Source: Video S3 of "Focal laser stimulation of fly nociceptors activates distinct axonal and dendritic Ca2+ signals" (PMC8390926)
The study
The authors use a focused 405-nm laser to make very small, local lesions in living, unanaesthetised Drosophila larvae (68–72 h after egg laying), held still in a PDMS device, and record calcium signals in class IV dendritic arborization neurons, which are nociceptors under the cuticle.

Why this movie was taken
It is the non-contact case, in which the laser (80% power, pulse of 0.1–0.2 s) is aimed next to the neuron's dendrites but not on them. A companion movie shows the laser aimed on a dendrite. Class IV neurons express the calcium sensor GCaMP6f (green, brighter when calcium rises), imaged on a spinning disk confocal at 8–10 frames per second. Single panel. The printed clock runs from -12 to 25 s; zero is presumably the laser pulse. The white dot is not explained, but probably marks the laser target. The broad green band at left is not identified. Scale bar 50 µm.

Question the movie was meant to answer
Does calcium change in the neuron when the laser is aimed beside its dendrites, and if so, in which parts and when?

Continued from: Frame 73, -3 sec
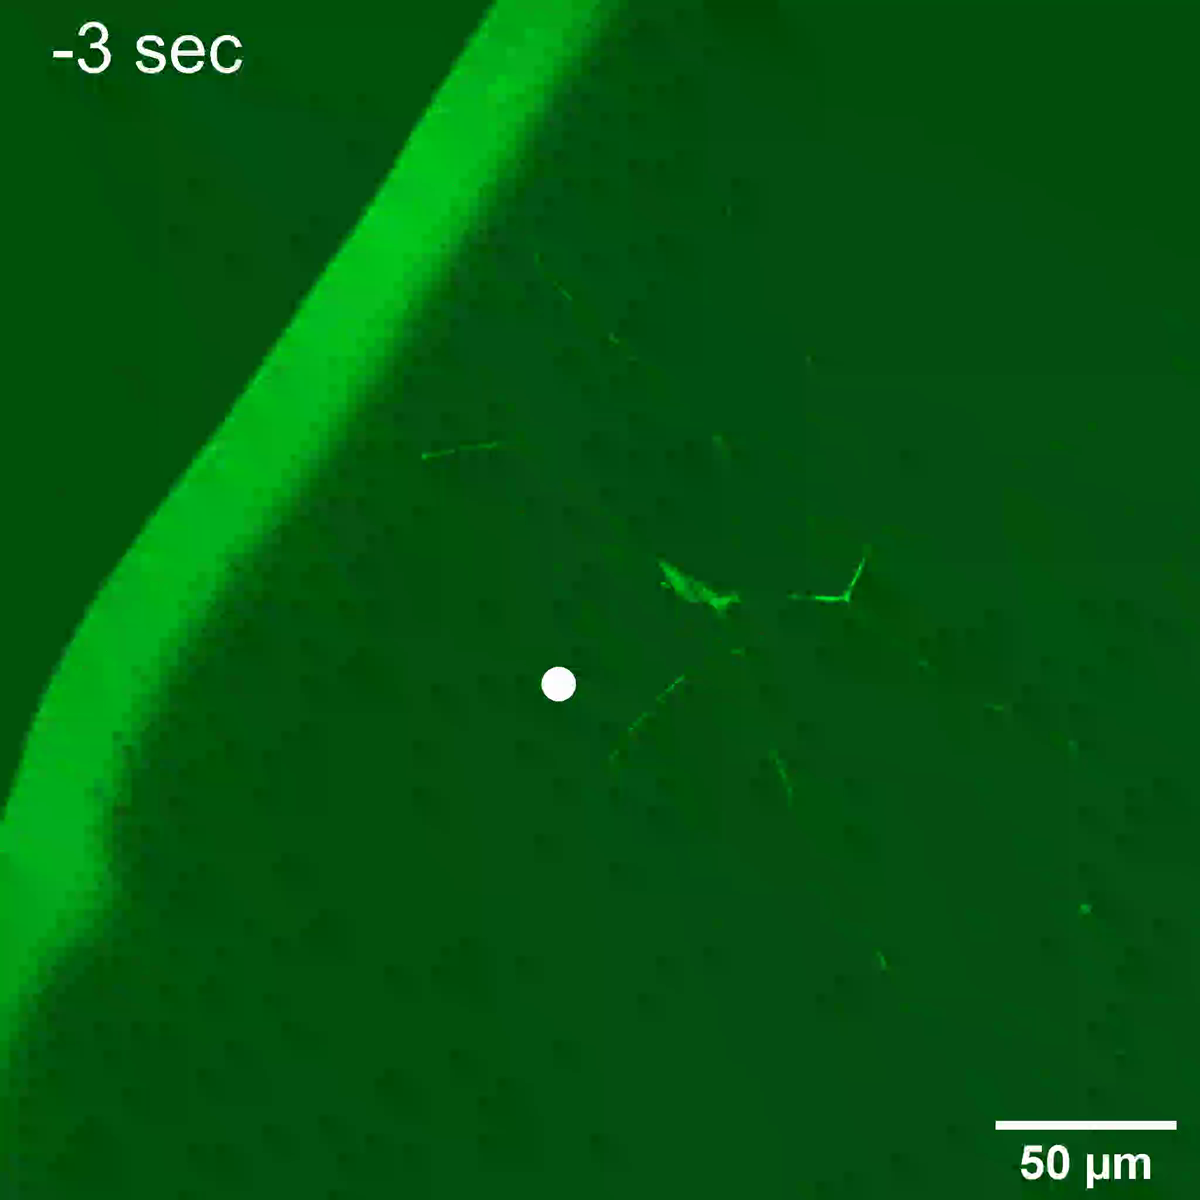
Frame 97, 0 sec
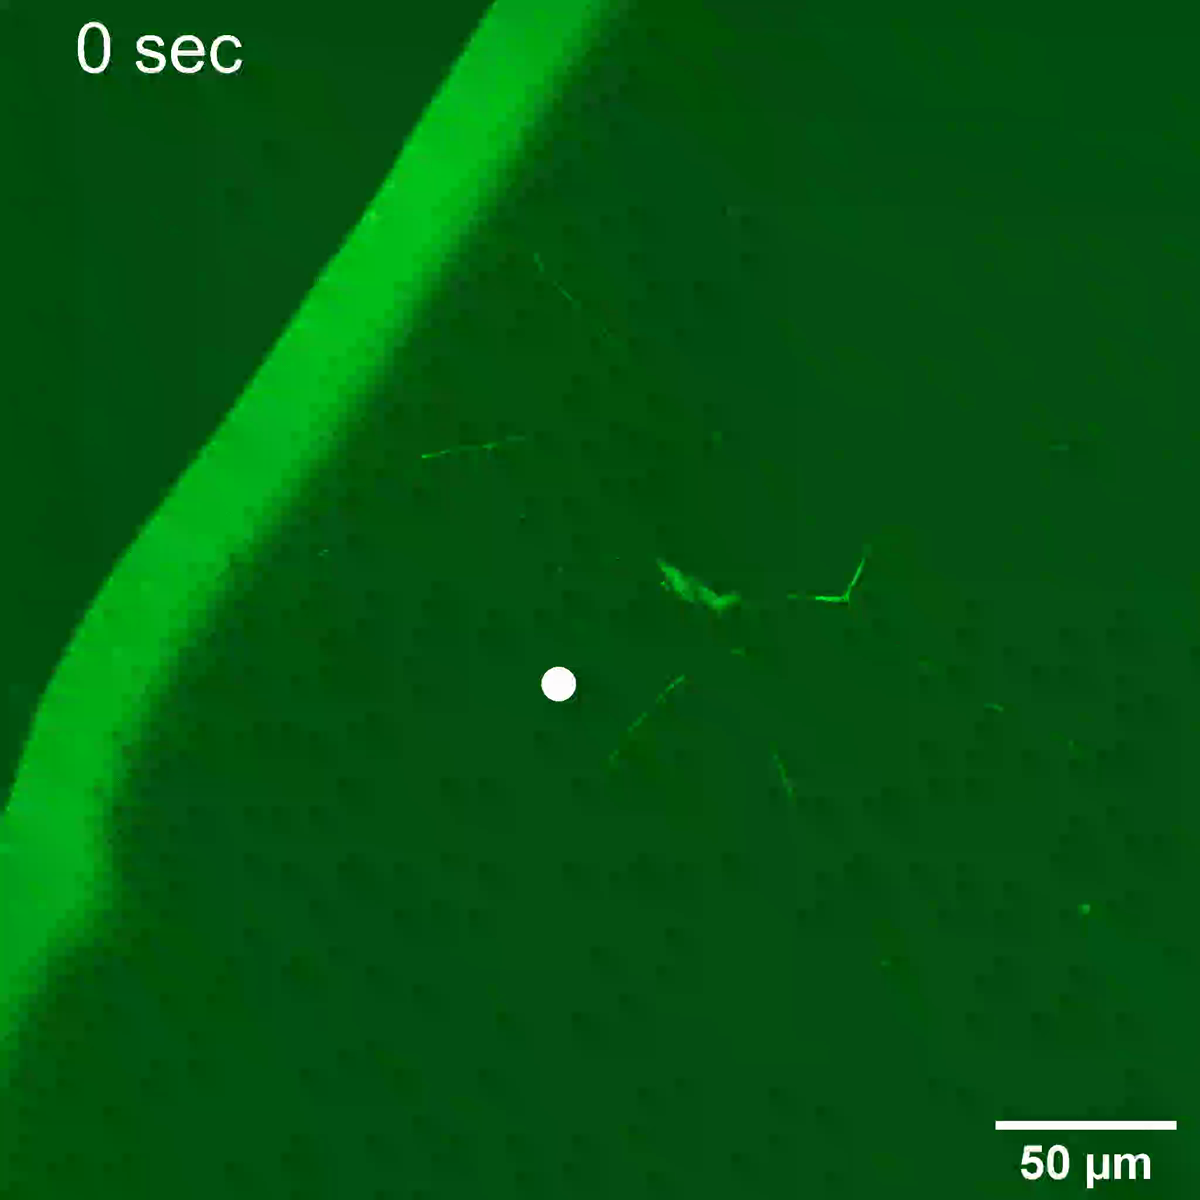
The nociceptor is still at its baseline as the clock reaches zero, because no laser flash has yet appeared. GCaMP6f in the soma and the thick forked dendrite stays near its resting level, no rise spreads from the branches nearest the dot, and the far stretch of the probable axon is barely visible. The dendrite near the bright band can be followed slightly farther, but such faint stretches also came and went earlier, so this is not a local response.

The clock shows only whole seconds, so a printed zero does not by itself mean that the laser has fired; a focused violet pulse should announce itself by scattered light and excited fluorescence. The quiet soma, dendrites and axon here therefore describe an unstimulated cell, not one that has ignored a stimulus.

The soma and dendrites hold their positions to within a fraction of a micrometre, so the larva is neither contracting nor pulling on the arbor. If a response comes, this steady state is what it must rise from: GCaMP6f typically reports calcium entry within about 0.1 s in other neurons.

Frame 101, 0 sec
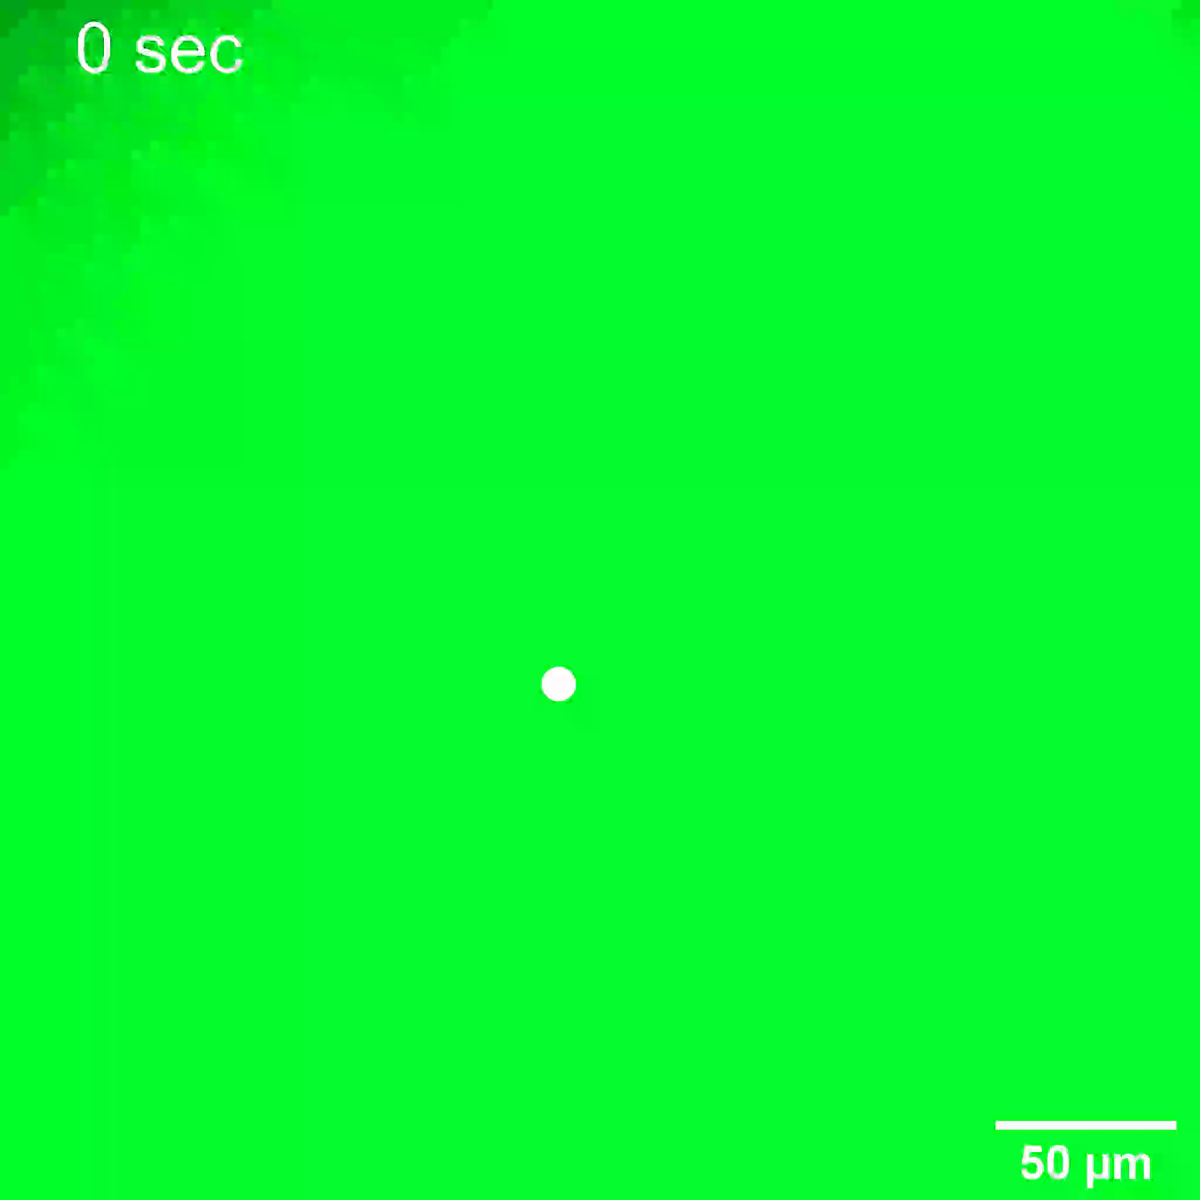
The larva is now receiving the laser pulse, so the nociceptor is being challenged, but its calcium cannot be read. The whole field saturates, apart from a partly dimmer corner roughly 200 µm or more from the dot. This is almost certainly laser light and the fluorescence it excites, not GCaMP6f reporting calcium: it hides the soma and dendrites and extends beyond the bright band, where no arbor was seen.

At the focus, cuticle and epidermis are probably absorbing energy, heating and perhaps generating reactive oxygen species, and hydrogen peroxide activates class IV neurons at nanomolar levels in other work (PMC3898224). Stray violet light may also reach dendrites beyond the lesion; in other work, class IV neurons sense short-wavelength light through Gr28b and TrpA1 (PMC4786431). A fine dendrite runs only about 6 µm from the dot, so missing the dendrites may not spare them all stimulation. Any calcium response can be judged only once the glare ends.

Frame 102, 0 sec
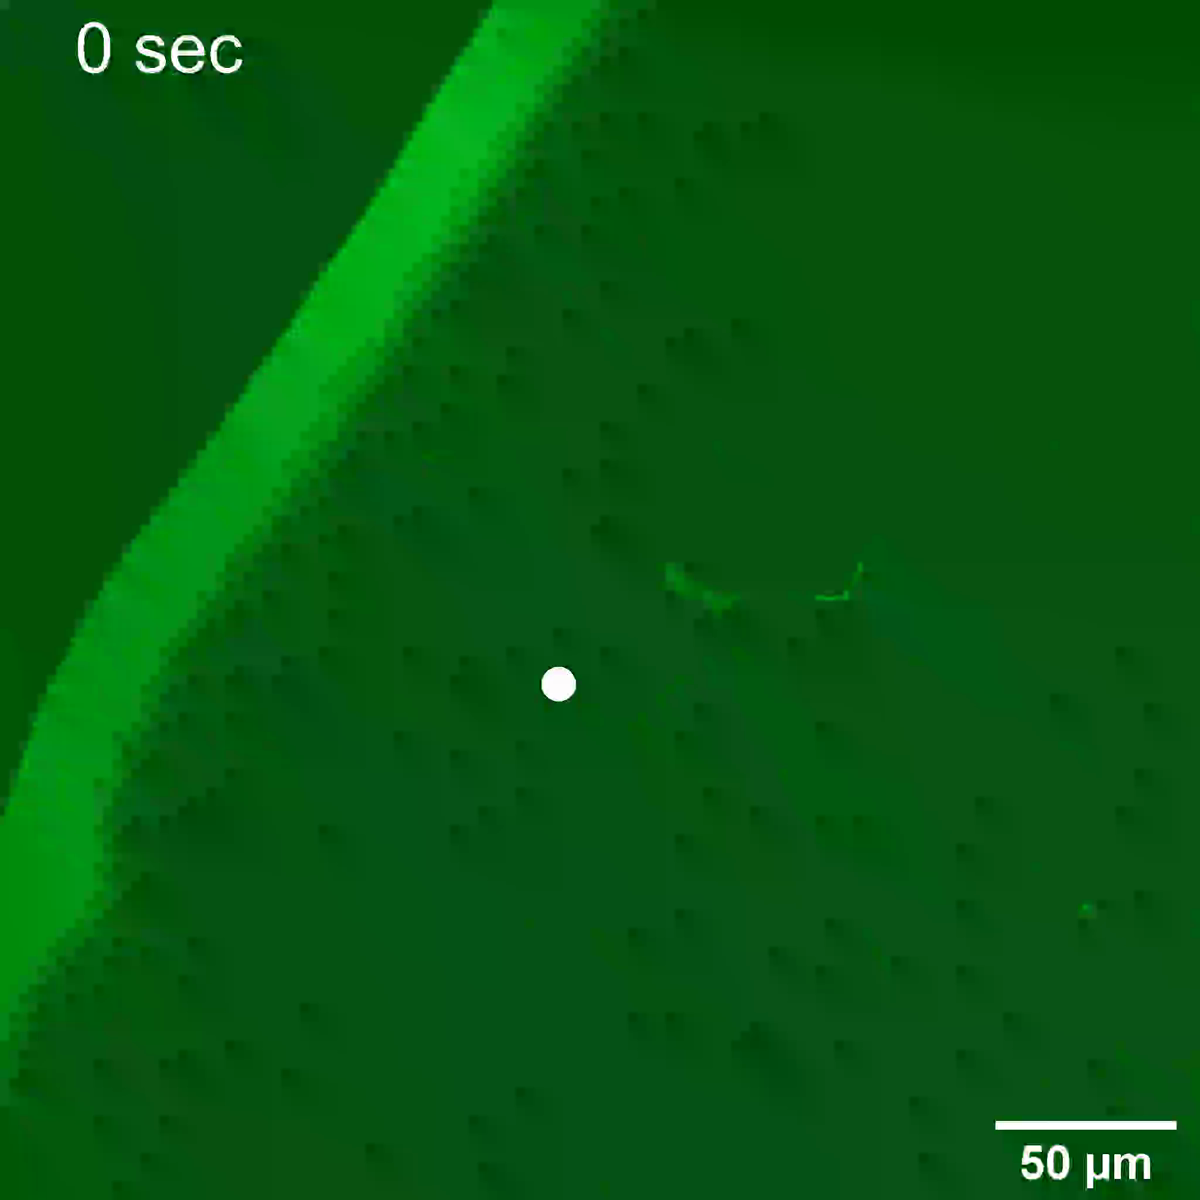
The pulse has ended, and the nociceptor shows no strong, arbor-wide calcium rise immediately afterward. The soma reappears about 45 µm from the dot, where it lay before, and is not conspicuously bright in GCaMP6f. A short fragment about 40 µm beyond it is probably part of the thick forked dendrite. The glare vanished while the clock still read zero, which supports laser light rather than calcium: GCaMP6f usually needs several tenths of a second to dim after a large calcium rise.

Most of the arbor is missing, but laser-induced degeneration is unlikely. Branches far from the dot vanished too, and the frame is coarsely compressed after the flash, so a weak or local signal in the fine dendrites near the target cannot be excluded.

The soma and bright band keep their places, so the larva has not visibly contracted. Direct activation by stray light or heat, if any, has not yet produced an obvious somatic signal; slower signals from injured epidermis remain possible.

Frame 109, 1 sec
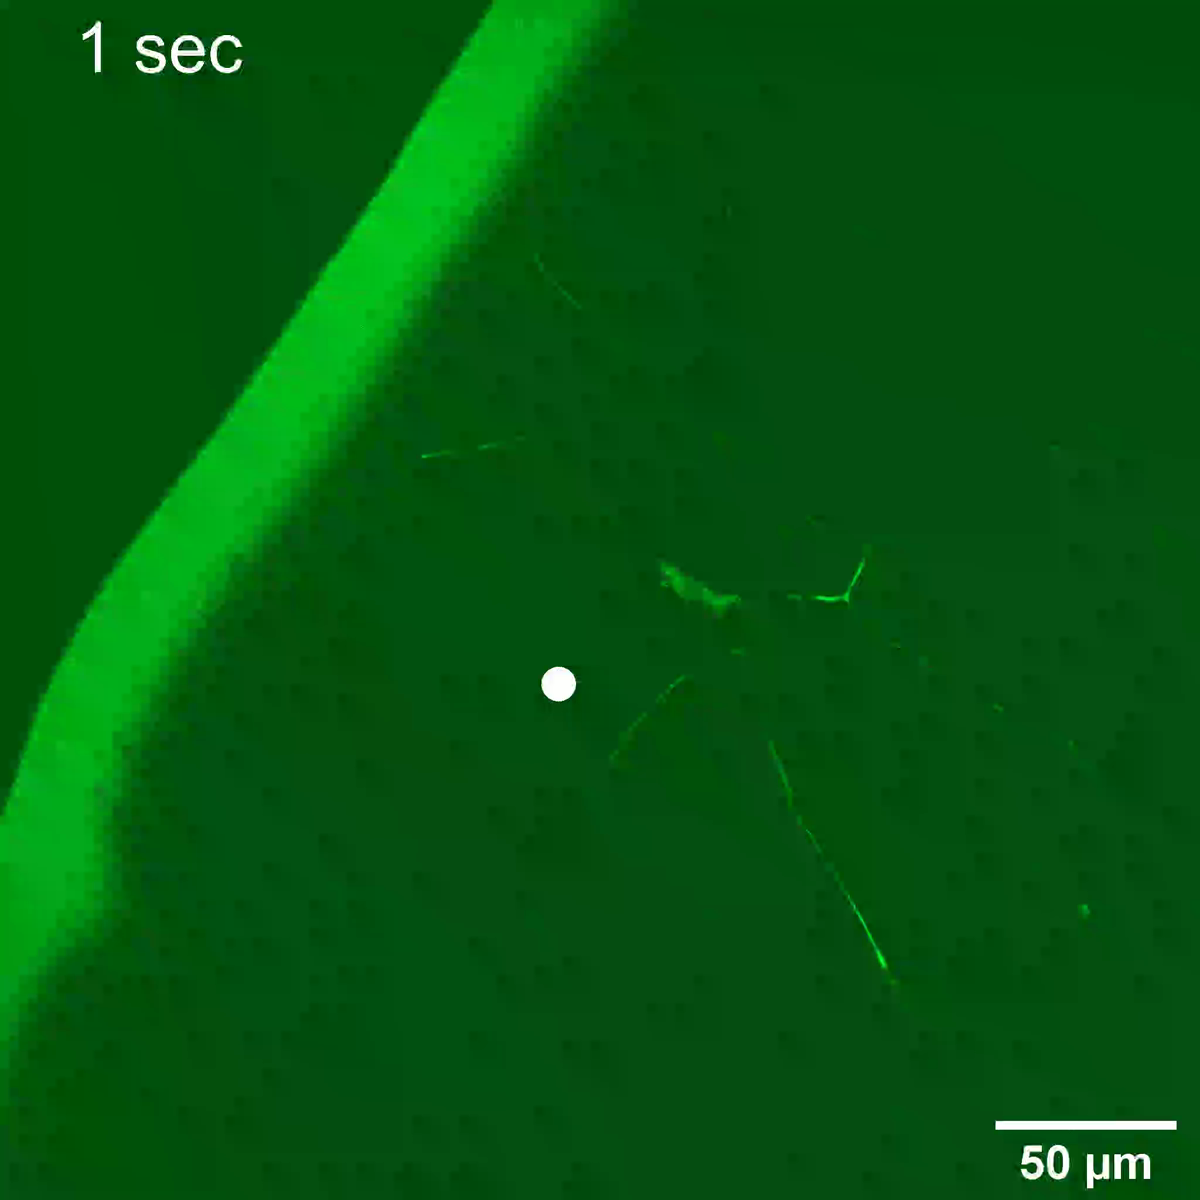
The nociceptor has probably been excited: within about half a second of the pulse, GCaMP6f brightens along its probable axon while the dendrites stay quiet. The far end of the axon, 90–115 µm from the soma, shows first, and by 1 s a continuous line runs back toward the soma, at three to four times the brightness of the same stretch in the clearest resting frames. Compression recovering after the flash cannot explain this, because it returned the dendrites only to their earlier levels or below.

The soma, the thick forked dendrite and the dendrite about 25 µm from the dot show no comparable rise, and that dendrite keeps its course without obvious severing. The calcium therefore does not look like entry through a local wound spreading inward, which should have been strongest near the target.

The likelier cause is spikes opening calcium channels in the axon. In other work, light evokes weaker receptor currents than heat in these cells and firing without large dendritic calcium transients, which need high-threshold L-type channels (PMC4786431). Stray violet light fits that pattern, but mild heat or epidermal signals could also excite the nearby fine branch. Which end of the axon filled first is uncertain, as the image is still being redrawn. The body wall shows no contraction.

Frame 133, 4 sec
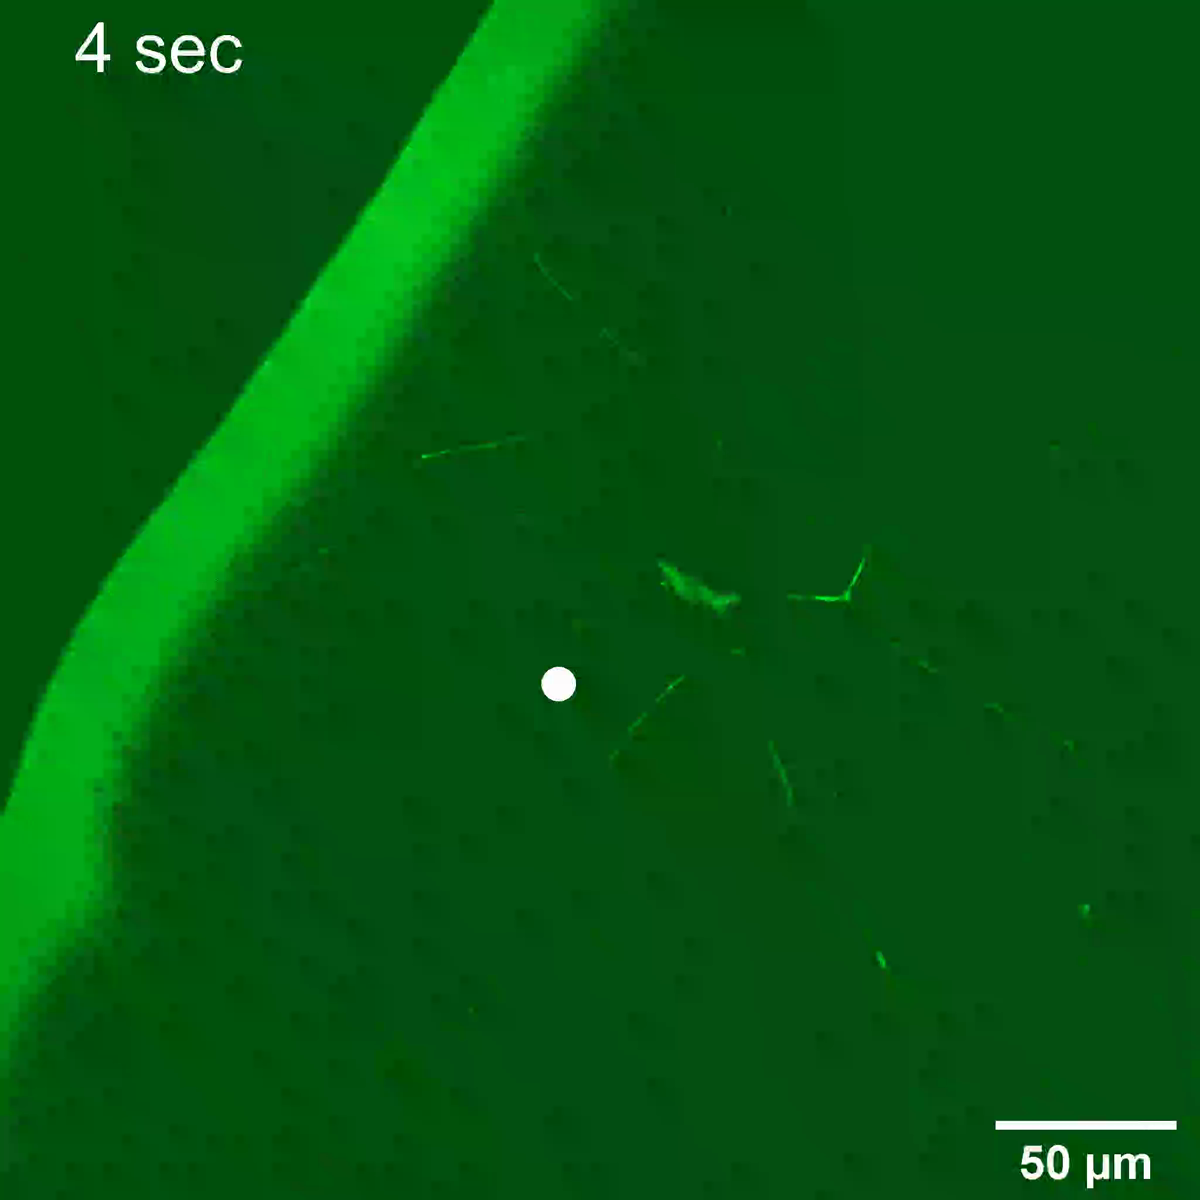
The nociceptor's axonal calcium response peaks and begins to subside, while its dendrites remain quiet. The probable axon stays bright from 1 to about 2.4 s, falls to roughly half by 2.5 s and is close to its resting level at 4 s, when only short fragments stand out. The fall comes in abrupt steps because the image is refreshed about every one and a half seconds, so the true decay was probably smoother.

A signal lasting a few seconds outlives the sub-second decay of GCaMP6f in other neurons, so the axon probably fired a train of spikes, or cleared calcium slowly, after a pulse of only 0.1–0.2 s.

GCaMP6f in the soma and the thick forked dendrite holds near its pre-pulse level, and no rise starts in the dendrite about 25 µm from the dot, which keeps its course without visible beading. In the companion recording, with the laser on a dendrite, the arbor of the same cell fills with calcium within about half a second. The difference suggests that dendritic calcium entry needs a stronger stimulus or direct injury, whereas axonal firing does not. The body wall stays still, although the device would restrict an escape contraction.

